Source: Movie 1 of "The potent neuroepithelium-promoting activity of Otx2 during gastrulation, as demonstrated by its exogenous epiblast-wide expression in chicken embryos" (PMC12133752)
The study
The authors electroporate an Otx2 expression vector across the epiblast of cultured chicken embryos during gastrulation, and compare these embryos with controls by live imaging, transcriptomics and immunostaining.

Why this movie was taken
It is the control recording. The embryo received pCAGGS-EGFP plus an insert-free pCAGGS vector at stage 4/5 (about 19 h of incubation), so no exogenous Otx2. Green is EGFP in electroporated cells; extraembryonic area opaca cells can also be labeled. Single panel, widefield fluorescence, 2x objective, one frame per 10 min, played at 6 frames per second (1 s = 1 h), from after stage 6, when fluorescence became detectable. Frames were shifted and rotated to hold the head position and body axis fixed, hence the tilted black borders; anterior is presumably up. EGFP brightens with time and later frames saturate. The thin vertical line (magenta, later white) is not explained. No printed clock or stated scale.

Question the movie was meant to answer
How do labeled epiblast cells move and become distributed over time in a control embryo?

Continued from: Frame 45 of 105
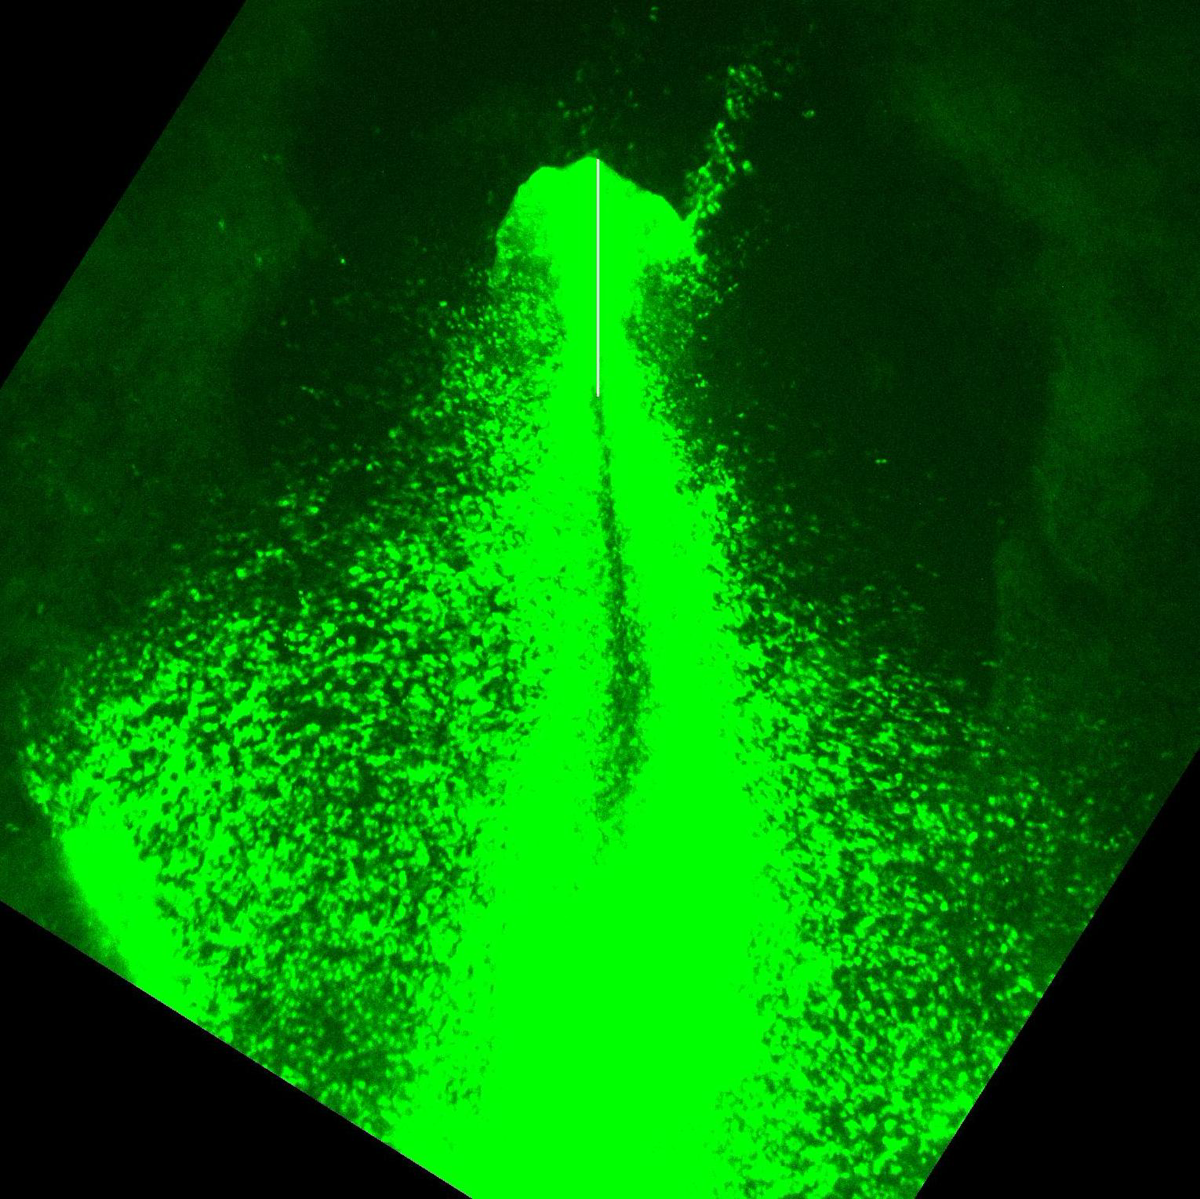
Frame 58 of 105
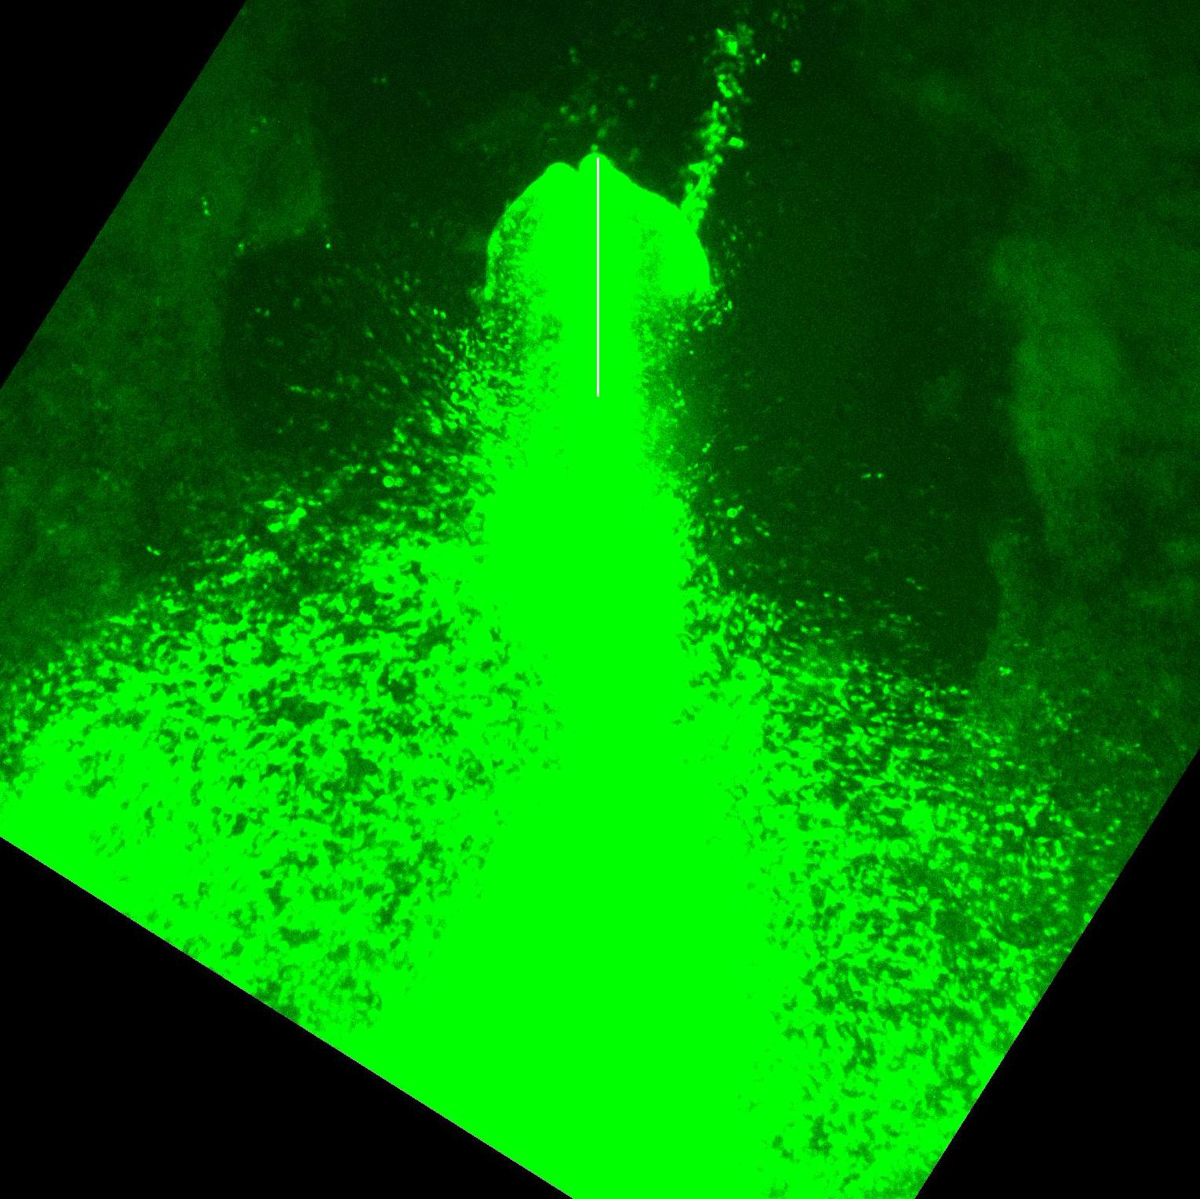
The embryo is turning its flat axis into a compact, raised neural rudiment, with the head most advanced. Over these 130 minutes the head cap widens and its side margins extend backward. A notch at its anterior edge, just left of the axis, deepens for about 80 minutes and then begins to shallow; it may lie between rising neural folds, but its off-centre position also allows uneven bending of the head fold. A bright rim now separates partly from the bright midline column on the left, as expected where folded ectoderm is seen edge-on beside neural tissue. The ectodermal strip on the right straightens and lengthens forward, so it is probably being stretched between the head and the surrounding sheet.

Behind the head, the axial column narrows and its right edge moves medially, showing that convergence continues, though cells beside the neck now approach at less than half their earlier speed. The midline slit thins, then disappears within about 90 minutes. Approaching neural folds may contribute anteriorly, but saturation also erases its posterior part, so this does not demonstrate tube closure. The posterolateral fields fill in mainly through rising EGFP; their cells stay widely spread, and the left border moves out of view.

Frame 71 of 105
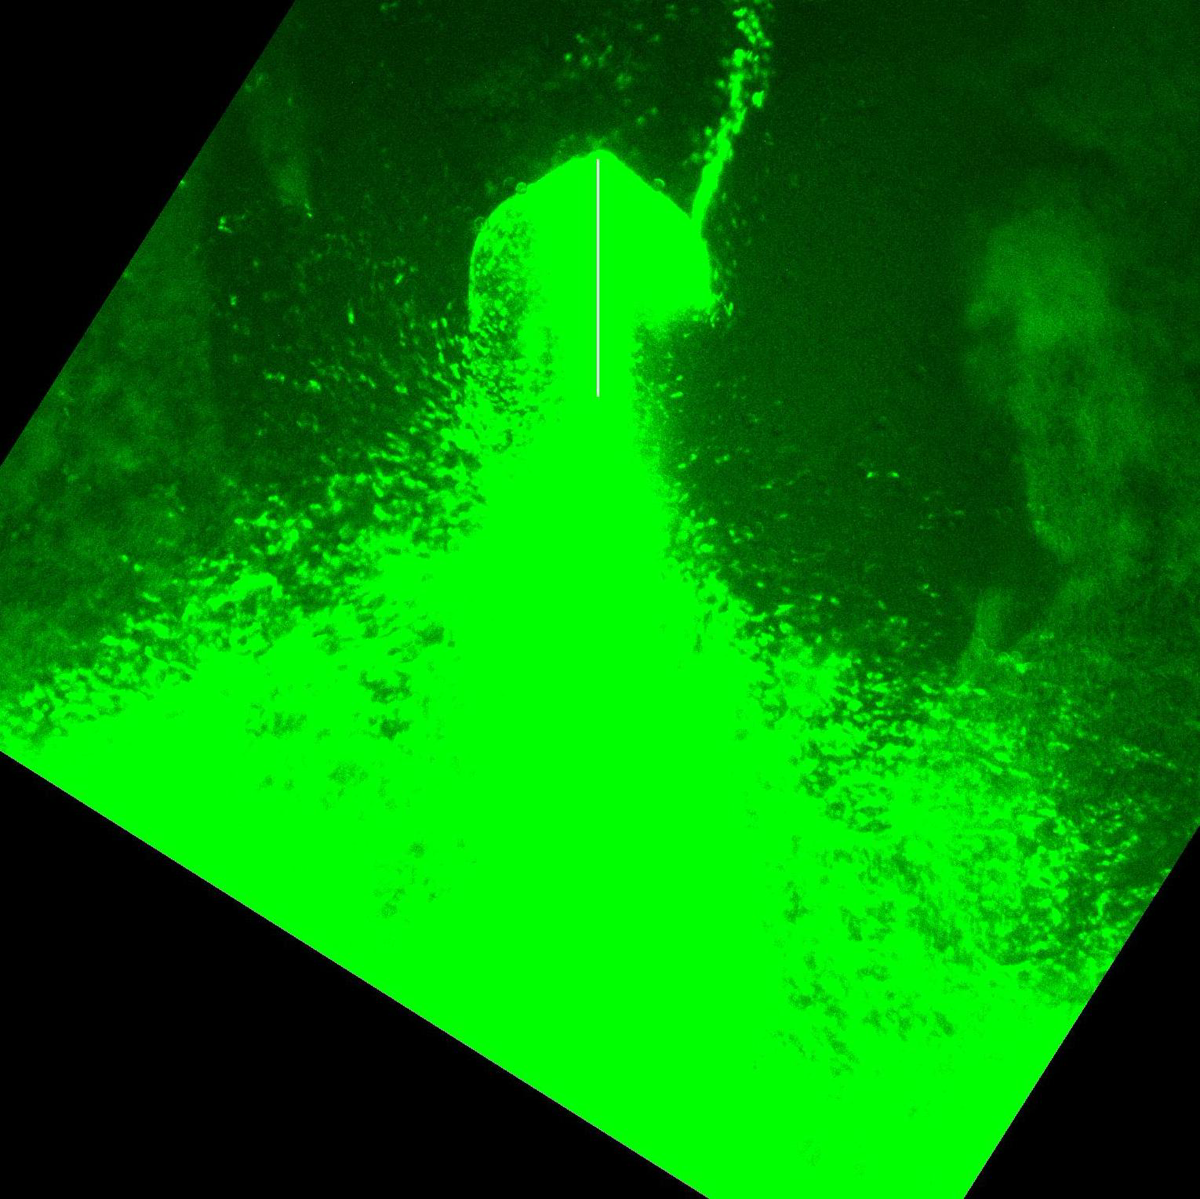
The embryo is now refining its head and narrowing its axis rather than redistributing cells broadly. Over these 130 minutes the notch at the front of the head shallows gradually and disappears, leaving a single pointed apex. The anterior neural folds may be meeting, but tissue bending or EGFP saturation could also hide the gap. The head's left margin moves outward and extends backward beside the neural column, consistent with surface ectoderm and the head fold continuing to reshape the head. The ectodermal strip on the right becomes thinner and smoother at its attachment, as expected if it is still under tension.

Behind the head, the right edge of the axial column shifts slightly medially, so convergence continues slowly. In the left posterolateral field, recognisable unlabelled gaps shrink almost in place. Increasing EGFP, rather than cell influx, therefore explains most of the filling, and large tissue flow there has slowed. Elongation may continue farther back, beyond what saturation and the field edge allow us to see.

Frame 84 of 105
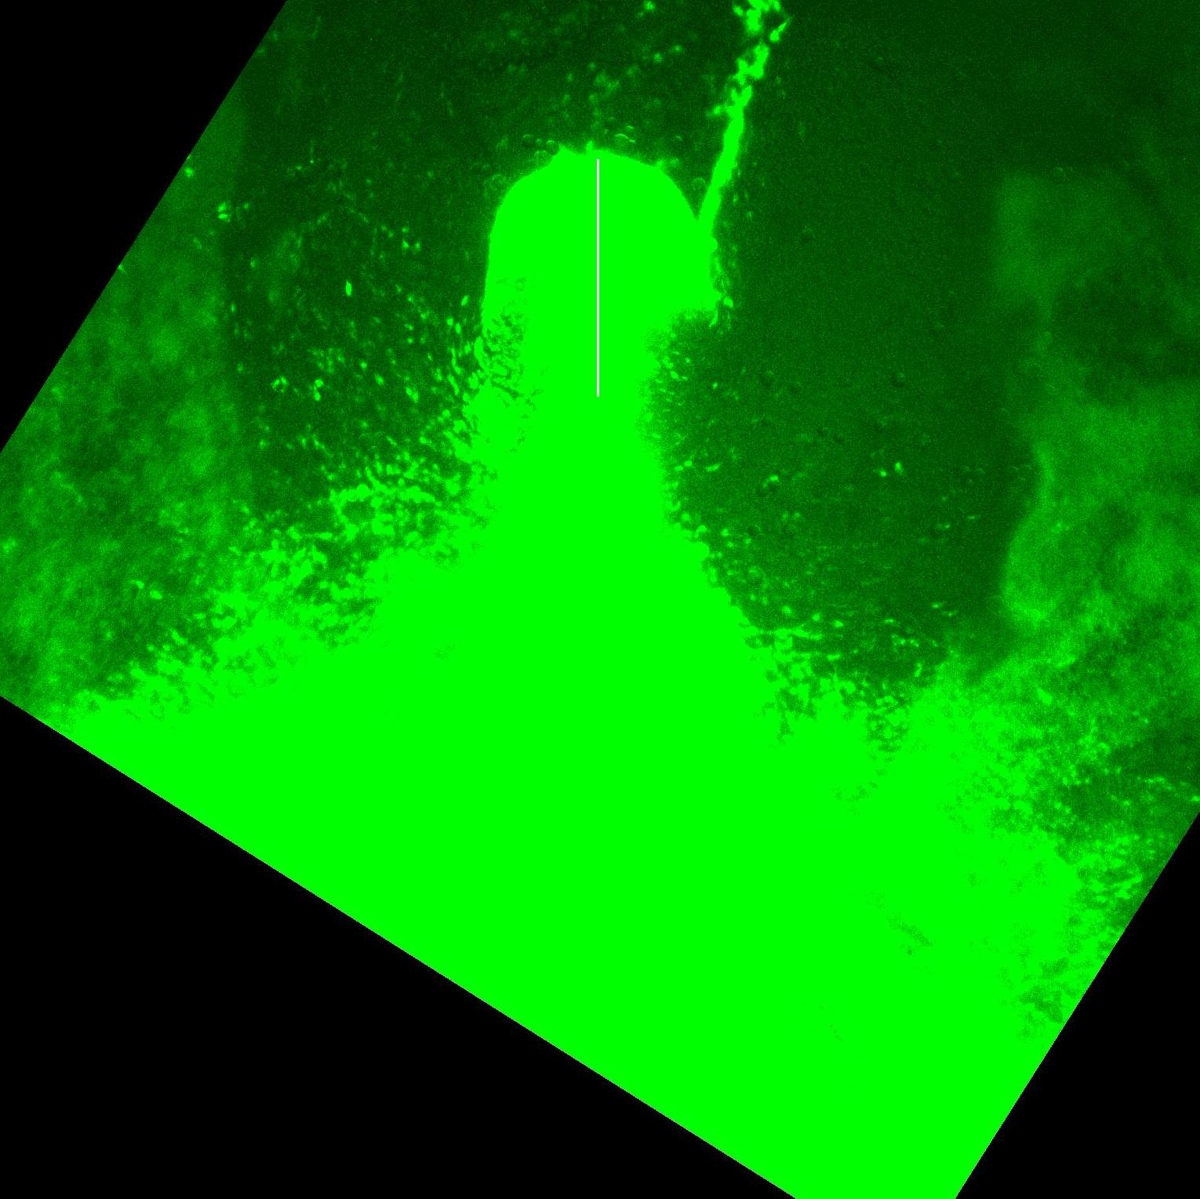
The embryo is now blunting the front of its head while the tissue behind continues to slide backward. Over these 130 minutes the pointed front gradually becomes a broader dome, so the point I noted earlier was a passing shape and not proof that the folds had met. The head as a whole barely changes its width: its left margin moves medially, but its right margin moves away from the axis by a similar amount. Cells on the left flank and beside the right neck drift the same way. This is therefore mainly a shared sideways shift of the embryo, from slight axial bending or alignment on the head, and not ectoderm drawing in around a closing tube. The unlabelled area inside the left margin fills too, but brightening EGFP could account for that. The ectodermal strip on the right stays taut and attached.

Behind the head, the axial column no longer visibly narrows; its right edge creeps outward, through the same shift and probably some spread of the saturated signal. Further convergence can therefore be neither shown nor excluded. Scattered cells on both flanks still move away from the head, so elongation continues. The last gaps near the axis in the left posterolateral field close almost in place, pointing to reporter accumulation rather than cell influx.

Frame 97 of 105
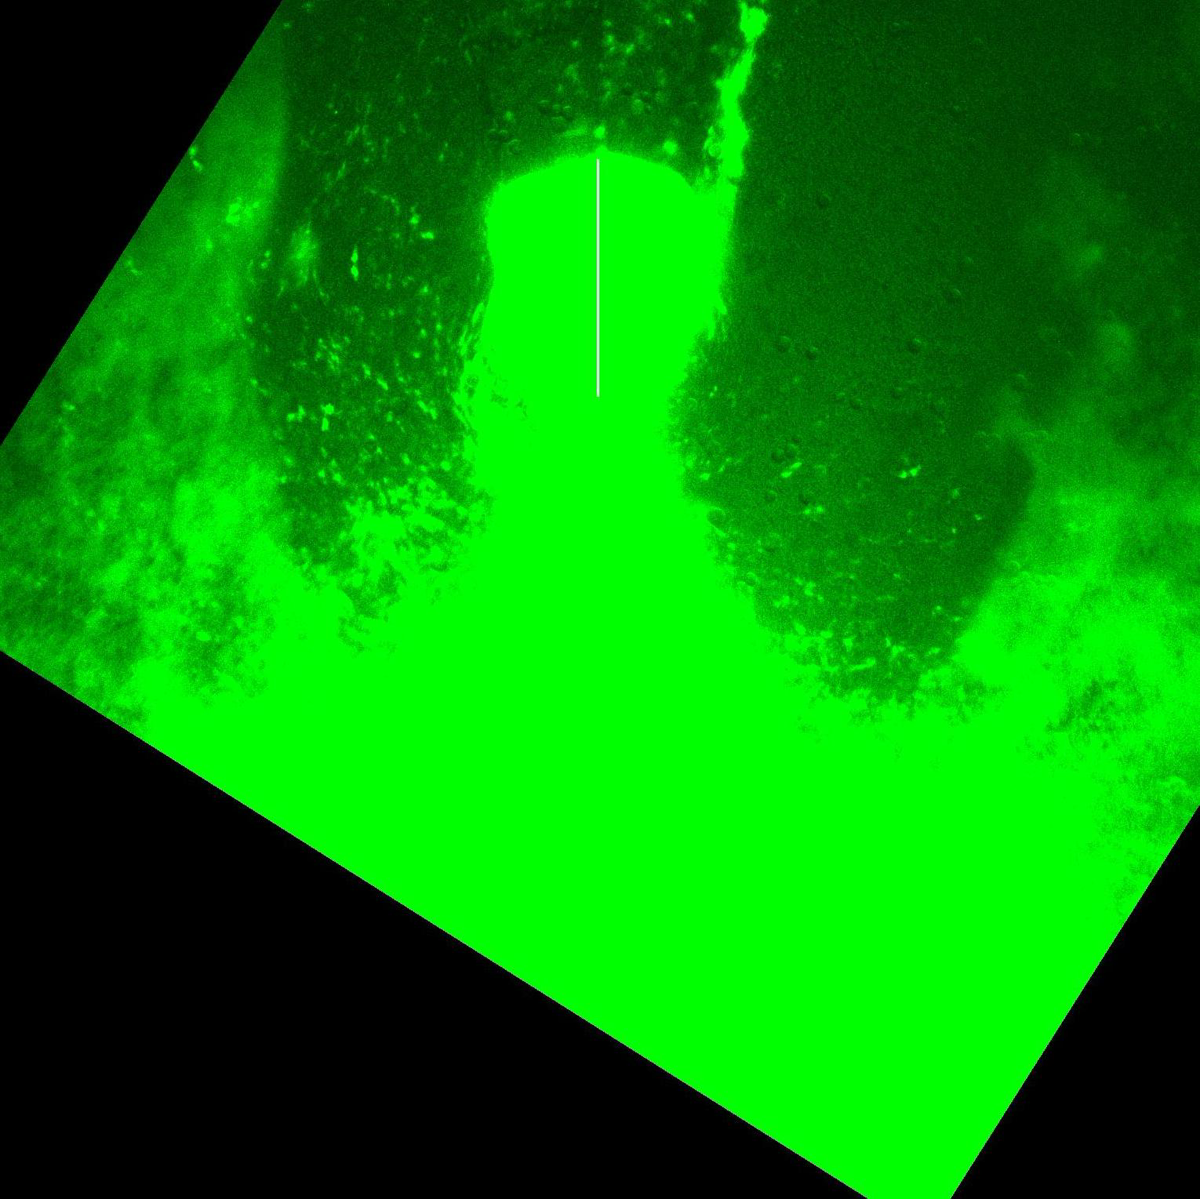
The embryo is broadening the front of its head while the surrounding sheet shifts around it. Over these 130 minutes the dome becomes a blunt, square-shouldered front, and the left shoulder bulges with a slight waist behind it. In chick embryos the forebrain is recognised by its lateral bulging at about stages 8 and 9 (PMC9017232), as optic vesicles start to push out, so that may be the cause, although saturation hides the brain wall and leaves general head folding possible. The ectodermal strip swings closer to the axis and meets the head farther forward, while cells along the left neck line up with its margin, as expected of surface ectoderm pulled around a rising neural tube.

Two different movements reshape the flanks. First the area opaca border beside the right trunk moves medially while the left side hardly moves. Then the left border and left flank cells move medially while cells beside the right neck move away from the axis, so this later part is again largely a shared sideways shift and not symmetric inward pulling. Gaps beside the trunk extend posteriorly, leaving a U-shaped, sparsely labelled area around the head. Tissue tension, perhaps altered by body folding or culture, may draw the right border in; neighbouring cells move together and independent migration is not evident.

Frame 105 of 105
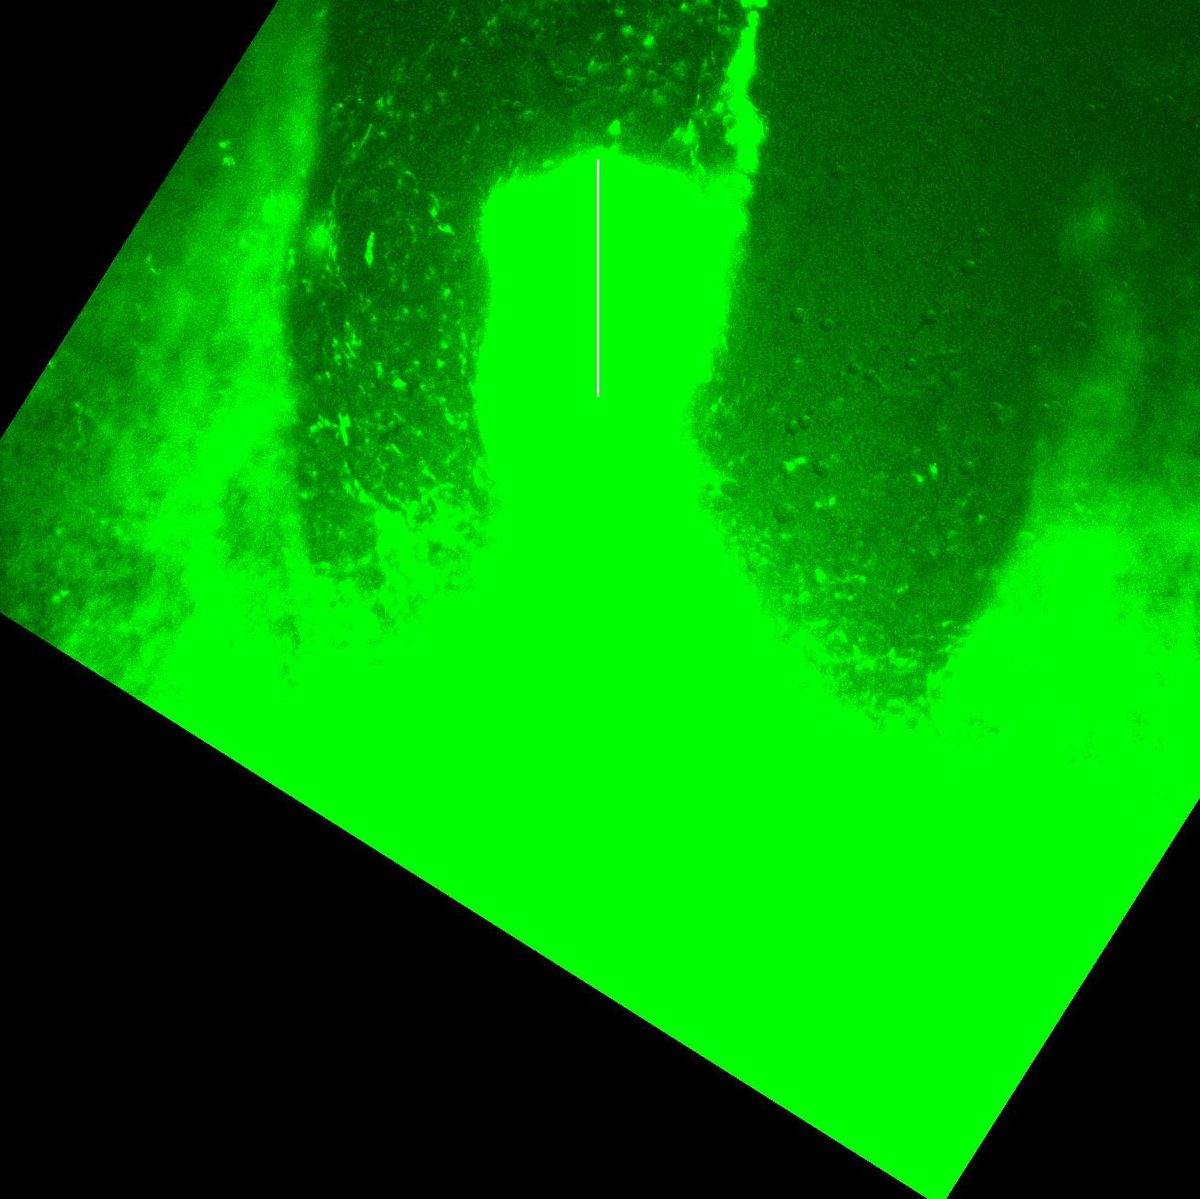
The embryo is still widening the front of its head as the recording ends. Over these 80 minutes both shoulders move outward above a narrower neck, the right one more. That two-sided bulging strengthens the case for early optic vesicles, but EGFP spread and ectoderm merging into the right margin could add width. The ectodermal strip thickens near its base and now runs almost straight forward from the right shoulder.

The left area opaca border and nearby cells keep moving medially, while cells right of the neck again shift away from the axis. The shared sideways shift therefore continues, from slight axial bending or alignment on the head, and it accounts for part of the right shoulder's larger movement.

Across this control movie, future axial cells converge and elongate, ectoderm beside the neck moves in with them, and more posterior lateral cells stay scattered. Neighbouring cells mostly travel together, so EGFP-labelled cells appear to follow tissue deformation; saturation hides individual trajectories within the axis.

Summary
The chick epiblast is a cohesive sheet that converges, extends and folds into a head and trunk, and EGFP-labelled cells mostly ride along with it. After one abrupt stretch of the whole sheet in the first ten minutes, probably a culture effect, convergent extension is already measurable within the first half hour: the labelled field narrows by about 1% and lengthens by 1 to 2% every ten minutes. By 4 h 20 min, dense labelled fields have moved medially into two longitudinal bands beside a poorly labelled midline, which streams backward past its flanks, while posterolateral cells spread outward. Between 4 h 20 min and 5 h 40 min two stripes in the head join into a rod, and by 7 h 20 min the front is a sharply bounded cap, probably the head fold with rising neural folds, and the midline gap has narrowed to a slit, front first. By about 9 h the slit is gone, but saturation prevents reading this as neural tube closure. The head's front then rounds (13 h 50 min) and broadens into square shoulders (16 h to 17 h 20 min), possibly early optic vesicles. Rising EGFP explains much of the later posterior filling.

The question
The movie answers this partly. Labelled cells near the future axis move medially and lengthen into a narrow column, ectoderm beside the neck moves medially too, and posterolateral cells stay widely scattered. Neighbours largely travel together, except where the midline slides back past its flanks. Frames 3 to 35 show this best, because individual cells and clusters can be followed; frame 45 shows the contrast between dense axis and dispersed flanks. After about frame 45, saturation hides paths within the axis, and by frames 84 to 105 it covers the trunk. Increasing EGFP mimics cell influx, and labelling is not uniform, so density is not a cell count. Cell identity, ingression and sorting cannot be determined. How Otx2 changes this needs the experimental movie.

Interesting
First, a labelled strip on the right condenses, straightens and stays attached to the head from about frame 35, after sharpening by frame 27. It may be surface ectoderm stretched by head folding, or tethered by damage or culture. I am confident of the change, but not of the cause. Laser cutting and measuring recoil would test for tension, and more embryos would show whether it is usual.

Second, the poorly labelled midline lengthens as its cells run backward faster than their flanks, then narrows front first (frames 14 to 51). Low plasmid uptake may explain why it is dim, and a deepening groove why it narrows. I am confident of the movement and narrowing, less of the groove. Unsaturated confocal sections with floor plate and notochord markers would test this.

Third, the area opaca borders do not move symmetrically: the right one comes inward beside the trunk mainly around frames 36 to 48 and 78 to 90, the left one spreads early and moves inward after frame 90, when tissue right of the neck shifts the same way. Sheet tension may change with body folding, but axial bending or head alignment could produce the late shift, so my confidence in a cause is low. Tracking landmarks on both sides without alignment, with local cuts, would test this.

